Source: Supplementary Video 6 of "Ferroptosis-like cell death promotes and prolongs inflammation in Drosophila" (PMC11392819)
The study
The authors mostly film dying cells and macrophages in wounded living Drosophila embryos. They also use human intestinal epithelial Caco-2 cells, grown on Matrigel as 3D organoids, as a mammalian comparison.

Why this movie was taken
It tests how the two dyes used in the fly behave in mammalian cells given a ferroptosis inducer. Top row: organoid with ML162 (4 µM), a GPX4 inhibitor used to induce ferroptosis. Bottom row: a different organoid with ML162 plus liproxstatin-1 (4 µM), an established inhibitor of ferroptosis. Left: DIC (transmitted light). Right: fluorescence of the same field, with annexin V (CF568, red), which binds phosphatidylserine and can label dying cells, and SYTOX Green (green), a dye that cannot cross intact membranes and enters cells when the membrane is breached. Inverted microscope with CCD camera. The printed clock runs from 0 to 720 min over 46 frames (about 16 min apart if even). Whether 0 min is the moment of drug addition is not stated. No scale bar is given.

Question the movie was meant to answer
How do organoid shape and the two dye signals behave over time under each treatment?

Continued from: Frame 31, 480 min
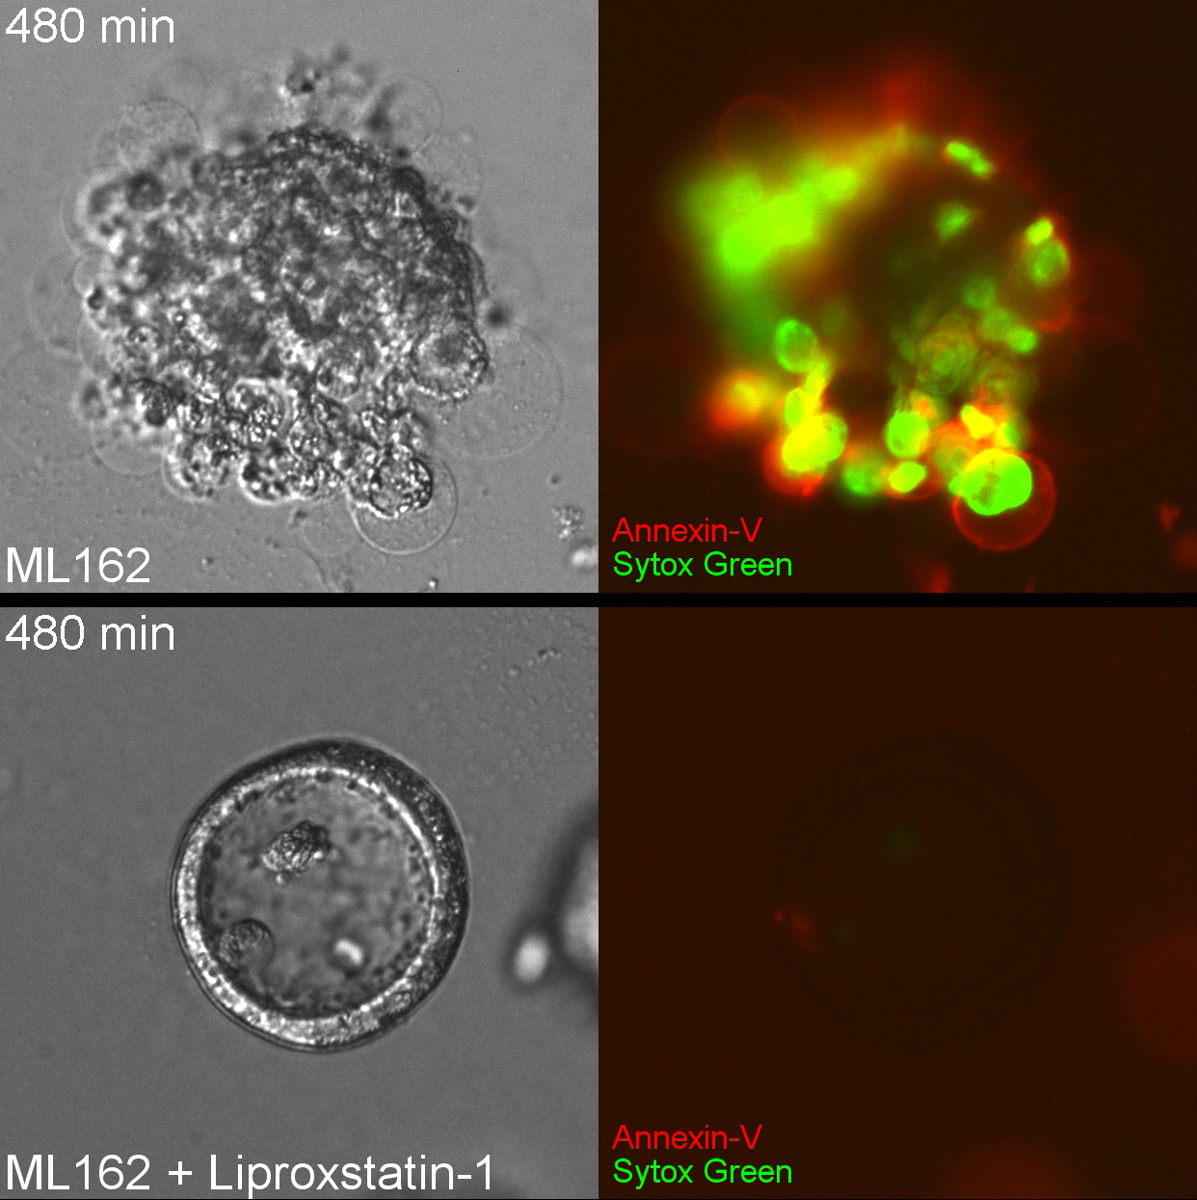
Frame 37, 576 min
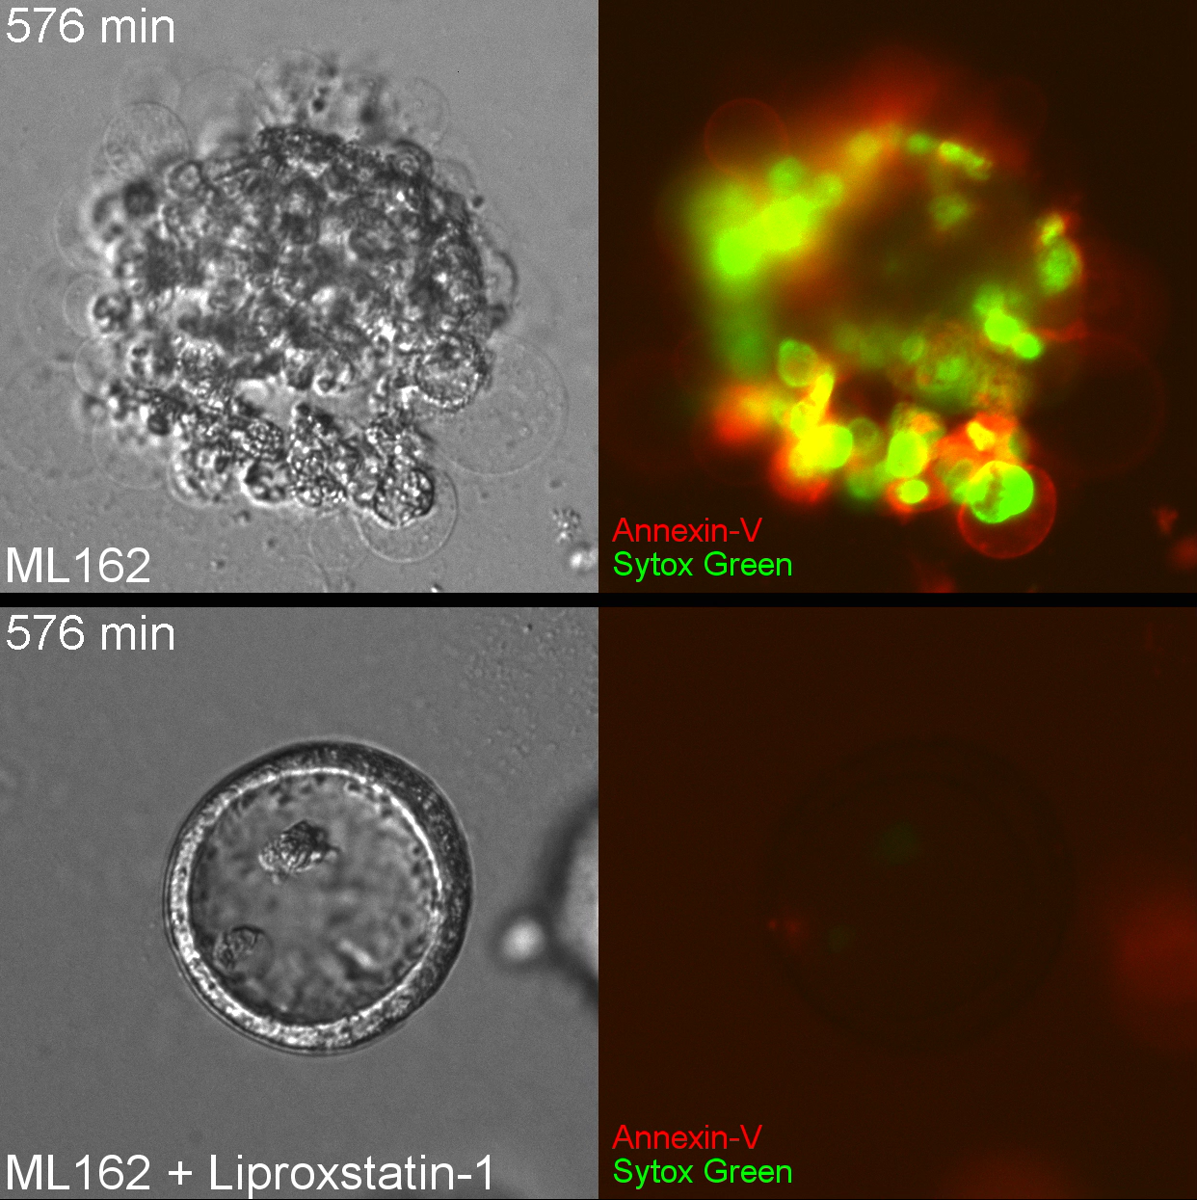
Cells of the ML162 organoid are now drawing apart, while new dye entry has slowed: the SYTOX-positive area hardly changes from 464 to 576 min, although annexin V keeps spreading. A smooth-edged clear space, already a thin crescent around one granular cell at 480 min, opens between the outer row of cells and the main cluster, is widest at about 544 to 560 min, then narrows by 576 min. It may be a true gap, left as dying cells lose the junctional grip that held them together. It may instead be a balloon blown by that granular cell and hemmed in by its neighbours, since the cell lay without its own SYTOX signal beside the space and first shows a faint SYTOX rim at 576 min. Faint SYTOX bodies also appear along the space's inner side in that frame, and a pair of bodies near the big-balloon cell brightens. Much of the cluster's centre stays dim despite its granular look, so disrupted shape does not by itself mean a breached membrane.

The large balloon has nearly stopped growing and keeps its faint annexin V outline, still without clear SYTOX in its cell body.

The liproxstatin-1 organoid continues the slow widening it has shown since the start, perhaps from fluid accumulating in its sealed lumen. Its annexin V patch shrinks rather than spreads.

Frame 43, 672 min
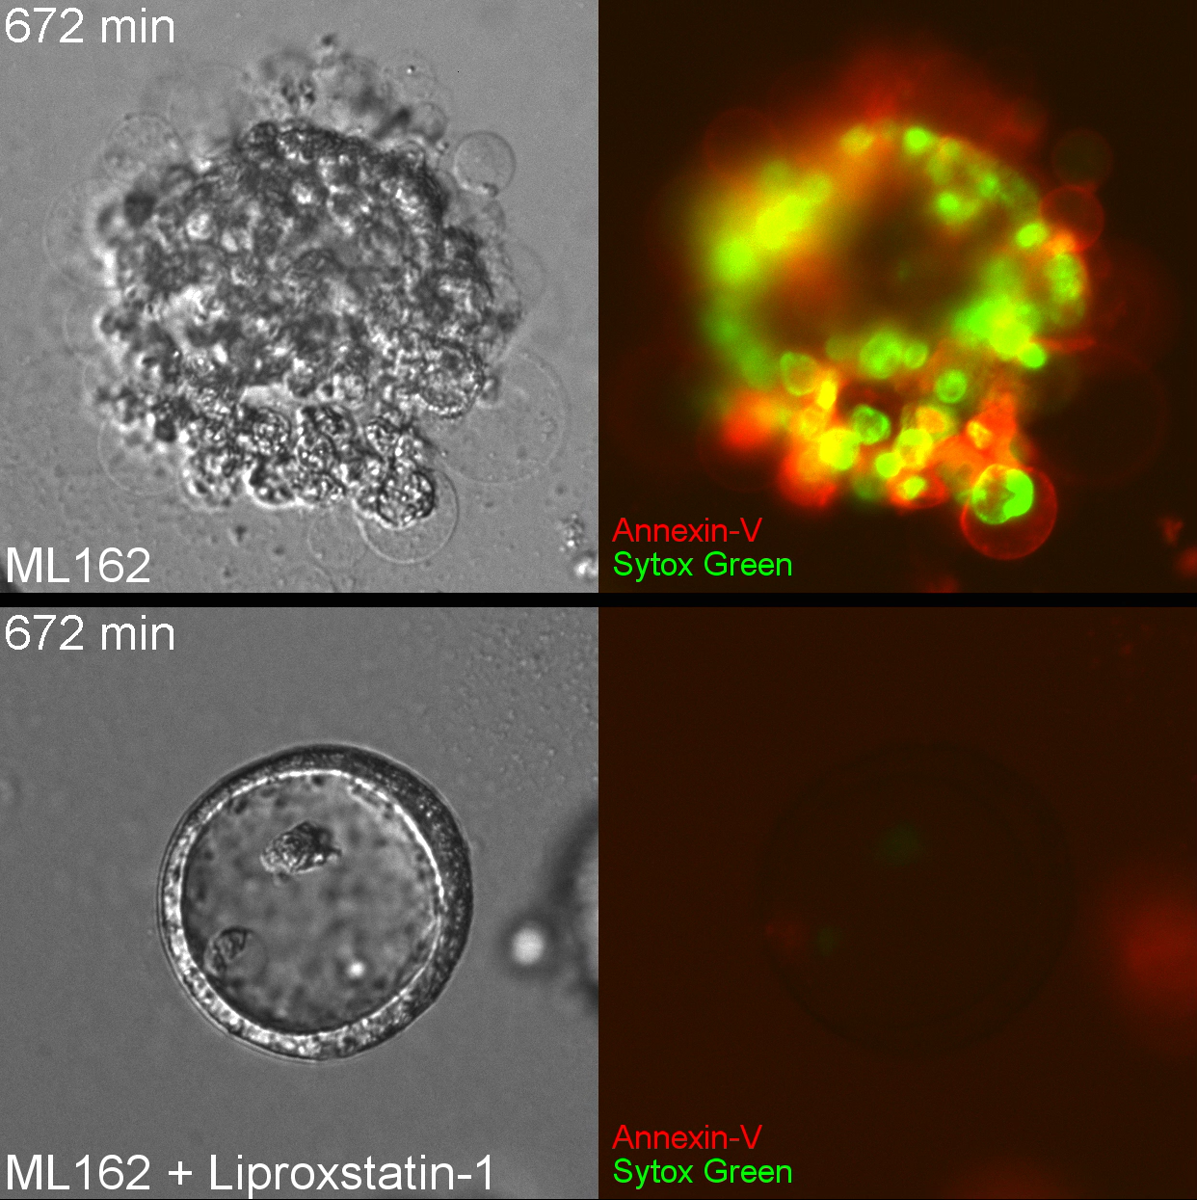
Lytic death now picks up again in the ML162 organoid, claiming part of the far margin that had largely kept SYTOX out. Clear balloons lift from this arc at about 576 to 608 min, then SYTOX appears along it, barely at 608 min and plainly from 624 min, strengthening into several distinct bodies by 672 min while annexin V outlines the balloons. Swelling therefore again seems to come first, by roughly 15 to 50 min, although overlapping cells make it hard to match each balloon to its body. The late recruitment argues against an exhausted process: these cells probably had more antioxidant reserve or reached the peroxidation threshold later, and a single fast wave from the first deaths would not explain an eight-hour delay.

The granular cell beside the clear space, only faintly marked at 576 min, gains a compact SYTOX signal by 608 min, so its membrane failed hours after it had lost its smooth shape. Cells along the inner edge of the space brighten too. The large balloon keeps its faint annexin V outline without clear SYTOX in its cell body, while the centre stays dim.

The liproxstatin-1 epithelium stays sealed. Its extruded luminal body now holds a dense, weakly SYTOX-positive core beside a clear blister, and that signal slowly strengthens, fitting a shed cell becoming leaky. The annexin V patch in the wall loses about two fifths of its signal, supporting a contained loss. The cropped neighbouring structure, in contrast, gains annexin V.

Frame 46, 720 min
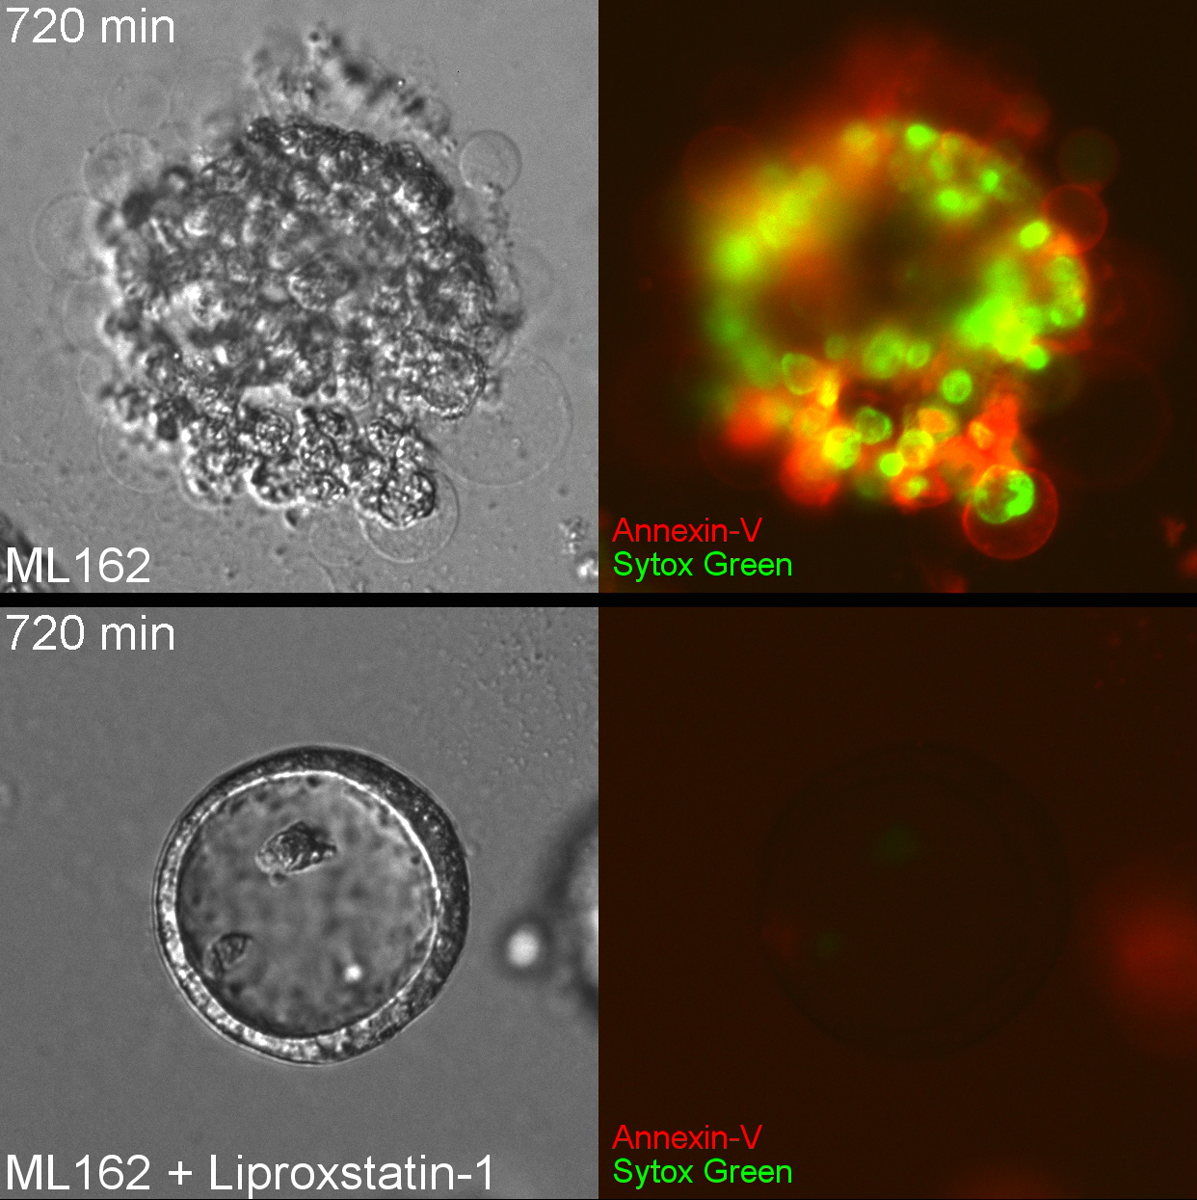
Death in the ML162 organoid is near a plateau, with little new dye entry and much of the cluster already breached. A compact SYTOX spot stays sharp on the margin near the clear balloons. Both organoids' fields dim by about a tenth at 704 min, an acquisition effect, so the apparent fading of the recently recruited far margin says nothing about its cells. Only a few bodies breached much earlier, including one side of the first balloon's interior, lose more SYTOX than that; they may be losing or degrading nucleic acid through their leaky membranes, though bleaching or focus drift could also dim them. The first balloon still carries its annexin V ring about nine hours after breach, roughly 30% narrower than at its largest measured size, so its membrane stays cohesive despite leaking. The clear space beside the outer row holds its width, and the large balloon's cell body still lacks clear SYTOX.

The liproxstatin-1 epithelium stays sealed around a clear lumen and ends about 17% wider than it began. This supports lipid radicals as the driver of lysis, within the limit of one organoid per treatment.

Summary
Caco-2 cells form a sealed epithelium whose membranes depend on GPX4 to remove lipid peroxides. ML162 blocks GPX4, and liproxstatin-1 traps the radicals that spread peroxidation. The ML162 organoid began mostly intact, with annexin V-marked debris on one flank. Blisters rose beside it from about 80 min, and SYTOX entered there first, at 128 min. Elsewhere a lobe, perhaps more than one cell, ballooned at about 112 min and admitted SYTOX by 160 min, with annexin V outlining its balloon, so swelling preceded the breach by roughly 30 to 50 min. Death then spread, reaching neighbours and separate sites by 224 to 384 min. One balloon collapsed at 336 min, while others stayed intact for hours. SYTOX spread paused from about 464 to 576 min while annexin V still rose and a clear space opened beside the outer row. Another arc of cells ballooned from about 576 min and admitted SYTOX from about 624 min. By 720 min the organoid was a cluster of rounded, granular cells, many dye-positive but the centre still dim. Probably peroxidised membranes leaked ions and took up water before failing, as in other ferroptotic cells (PMC8167089).

With liproxstatin-1, the filmed organoid stayed sealed. It widened steadily as its wall thinned, and lost apparently one cell, extruded into the lumen at 368 min with weak SYTOX signal and a small annexin V patch in the adjacent wall.

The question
The movie answers descriptively and clearly for these two organoids, but only partly for the treatments. Under ML162 the smooth cyst blistered, ballooned and broke into granular cells. SYTOX and annexin V rose from local signals at 0 min to much of the organoid (192, 384, 576 and 720 min). SYTOX filled cell bodies while annexin V outlined balloons, often by the same frame, so annexin V here does not by itself indicate apoptosis; ferroptotic Jurkat cells also bind it (PMC6368547). With liproxstatin-1 the wall and lumen persisted with little dye in the same frames, consistent with ferroptosis.

There is one organoid per treatment, their starting states differed, drug timing is unstated, and no untreated control is shown. Both fields dim by about a tenth at 704 min, so late brightness falls are not biological evidence.

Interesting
1. Annexin V may come before SYTOX in some ML162 cells. One balloon gained an annexin V outline at 304 to 320 min, collapsed by 336 min, and a body at its base filled with SYTOX at 336 to 352 min. Another large balloon, faintly outlined by 480 min, had no clear SYTOX in its cell body through 720 min. Phosphatidylserine may be exposed before a SYTOX-sized breach, as reported in Jurkat cells (PMC6368547), or the nucleus may be out of focus. Moderately sure of the observation, unsure of the cause. Test with confocal imaging, a second impermeant dye, and osmotic protectants of graded size.

2. The liproxstatin-1 organoid grew about 17% in diameter over 720 min, fastest early, while its wall thinned. Cells were probably still pumping ions and fluid, which would mean working junctions and transport. Fairly sure of the expansion; focus may exaggerate the thinning. Test with CFTR or Na/K-ATPase inhibitors and a luminal tracer.

3. A neighbouring structure at the edge of the liproxstatin-1 field gained faint annexin V from about 352 min, shed a small body from 384 min, and became clearly annexin V-bright between about 544 and 624 min. Protection may be incomplete, or another death pathway may act. Low confidence in the cause, because it is cropped and defocused. Test by scoring many organoids with and without a caspase inhibitor, alongside a lipid-peroxidation reporter.

